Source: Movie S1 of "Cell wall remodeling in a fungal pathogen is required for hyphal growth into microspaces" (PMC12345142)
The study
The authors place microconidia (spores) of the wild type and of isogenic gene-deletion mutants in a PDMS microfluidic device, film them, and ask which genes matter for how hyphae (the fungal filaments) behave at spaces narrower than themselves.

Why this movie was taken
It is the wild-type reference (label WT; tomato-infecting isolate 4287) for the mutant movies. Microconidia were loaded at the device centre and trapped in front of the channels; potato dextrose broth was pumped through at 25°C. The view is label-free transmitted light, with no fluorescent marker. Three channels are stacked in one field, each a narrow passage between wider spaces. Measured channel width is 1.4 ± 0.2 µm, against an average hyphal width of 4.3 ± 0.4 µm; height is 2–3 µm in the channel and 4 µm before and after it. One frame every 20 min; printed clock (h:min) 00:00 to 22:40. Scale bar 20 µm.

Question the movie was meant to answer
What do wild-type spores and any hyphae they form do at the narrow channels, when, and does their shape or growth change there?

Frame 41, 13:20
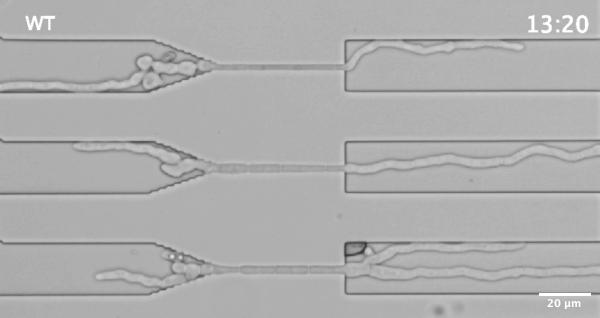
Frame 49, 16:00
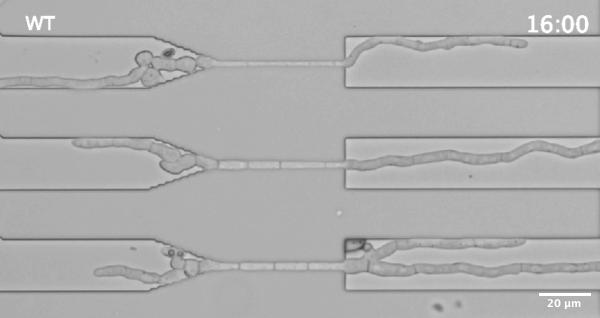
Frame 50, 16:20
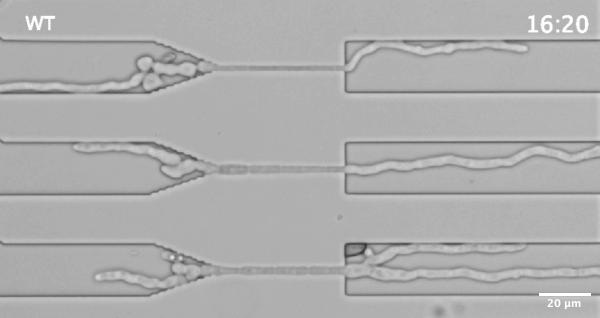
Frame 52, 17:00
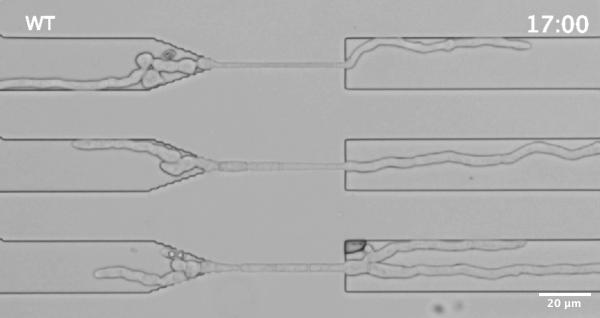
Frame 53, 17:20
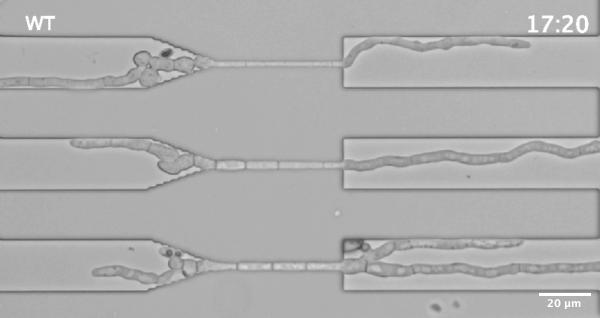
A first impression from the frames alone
One apex restarts after hours of near-arrest while other visible tips stay stopped. Seen: the top apex nearly stops from about 13:20, gains only 1-2 µm to 16:00 and creeps until 18:00. It then speeds up to about 5 µm per 20 min, slows to about 2, and leaves the view by 20:40. The bottom branch and two rear tips never restart. Known: hyphal apices can pause and re-form a vesicle supply. Inference: the quiescence is reversible and selective. A general return of nutrient should have woken several tips, so a local cue or cytoplasm recycled from older, patchy compartments is more likely. The pulse-like speed profile would fit a limited supply. The background does not predict this.

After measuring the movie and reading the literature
One stalled fungal tip restarts after hours
One of four visible tips of a fungus that had stopped growing in a microscopic device started again after about three to four hours; the source paper already says such temporary stops happen, and the movie cannot show why this tip restarted.

What could not be tested comes first: flow and nutrient were not recorded, there is no vesicle or autophagy marker, and the leading tips of two of the three hyphae are outside the field. The cause of the restart is therefore open.

The event itself is real, in 1 of 4 visible wild-type tips. After registering frames on the device walls, the tip of the top hypha, about 70 µm beyond its channel, falls from 7.3 µm per 20 min before 12:00 to 0.6 µm in total between 14:00 and 16:40. It creeps 2.8 µm by 18:00, then accelerates through 2.4, 3.1, 4.0 and 5.2 µm per 20 min and reaches the image edge by 20:20. Over 14:00-22:40 the other three tips move 0.2 µm or less, with scatter of 0.2-0.3 µm. No frames are repeated and the tip stays visible through the stop.

Two parts of the first account need trimming. All four visible tips slowed between about 10:40 and 13:20, rear tips about an hour before the top one, so the stop was broadly shared. The closing 'pulse' rests on one slower interval before the tip meets the edge.

One of five other movies opened, the fmk1Δ mutant, shows the same behaviour. Its front apex restarts at 14:20, stops for about five hours, and restarts at 22:20. The first restart includes both inspected tips, which supports a common cue there and counts against a selective wake-up. Also against a simple common cue, the rear tip in that movie was still advancing when the front one had nearly stopped. In ck1Δ a stopped tip stays stopped while its neighbour grows.

Limited medium in small chambers is the likeliest cause of the slowdown. Methods print 12 mL/h from 5 mL, about 25 minutes of supply if correct, and hypha-filled channels restrict flow in a similar device. But the bottom branch, stopped equally far from the outlet, never restarts. Chance recovery and leader status remain open. Recycling from old compartments is untested; granular contents also fill hyphae whose tips never wake. A small stage shift at 17:20 leaves a disturbance possible.

The source paper says that some wild-type hyphae temporarily stop after the channel and most continue. Figs 1, 2 and S1 give no time course; Figs 3-5 were not opened as images. Pausing, resuming and uneven stopping are also described in PMC7481688. What remains is the timing of one tip: a well-measured example of reported behaviour.

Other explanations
1. Spontaneous pause and recovery of one apex, independent of medium, about 25%. For: pauses and resumptions are reported in this device and in other fungi; slowdowns are not exactly simultaneous. Against: 4 of 4 visible tips slowed within less than three hours.
2. The first reader's idea, a limited internal supply recycled from old patchy compartments, about 10%. For: hyphal contents become granular late, and dark bodies and septa lie behind the tip. Against: granularity also appears in hyphae whose tips never restart; the pulse profile is cut off by the image edge; no marker. Untested.
3. Leader versus side-branch status, about 10%. For: the restarted tip is the only apex seen beyond its channel, while the stopped front tip is a side branch. Against: n = 1 against 1, leaders out of view. Untested.
4. Artefact (drift, focus, splice, growth out of plane), under 3%. Against: stationary tips flat to 0.2-0.3 µm SD; no repeated frames; 4 µm deep chamber; tip visible and rounded throughout.
A stage shift of about 1 µm at 17:20, near the start of the restart, leaves an unrecorded disturbance open (about 2% of its own).

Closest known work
Nearest opened: PMC12345142 (source): same organism, device and event class; some WT hyphae temporarily stop after the channel and most continue. Left over: a timed multi-hour stop about 70 µm beyond the exit, with 3 of 4 visible tips not recovering.
PMC7481688 (opened, passages): in microchannels, hyphae (Talaromyces helicus, Neurospora) 'sometimes stopped for a while and then resumed their growth'; in branched networks some stop completely while others keep growing; of two approaching hyphae that paused, one resumed. Same: pause, resumption, selectivity. Differs: species and geometry.
PMC8092280 (opened, passages): Neurospora hyphae lose polarity after the channel and growth resumes as new branches. Differs: swelling, new apices rather than the same apex.
Abstracts only, not opened: PMC5519613 and PMC7138781 (apical compartments can sustain their own growth, somewhat against a need for old compartments); PMC12069525 (subapical cells support tip growth in Trichoderma, somewhat for an internal supply).

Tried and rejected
- Drift: removed by wall registration; the event persists.
- Repeated or spliced frames: none found.
- Focus: contrast flips through the movie but the tip outline stays visible.
- Automatic tracking failed for the bottom branch before about 12:20 and for the top apex from 19:40 near the edge; those positions were read by eye from aligned strips.
- Width before and after restart: edge detection gave a quantised value and failed during the arrest; no width claim.
- Same kind of measurement in fmk1Δ finds stops and restarts; its tracking is invalid after 24:20, and frame 46 is out of focus.
- Frame differencing: weak as a test, because the bottom-branch region also changes with focus (2.4 against 2.7 in the top region for frames 58-59); not used.
- Searches for selective restart after starvation found no direct match.

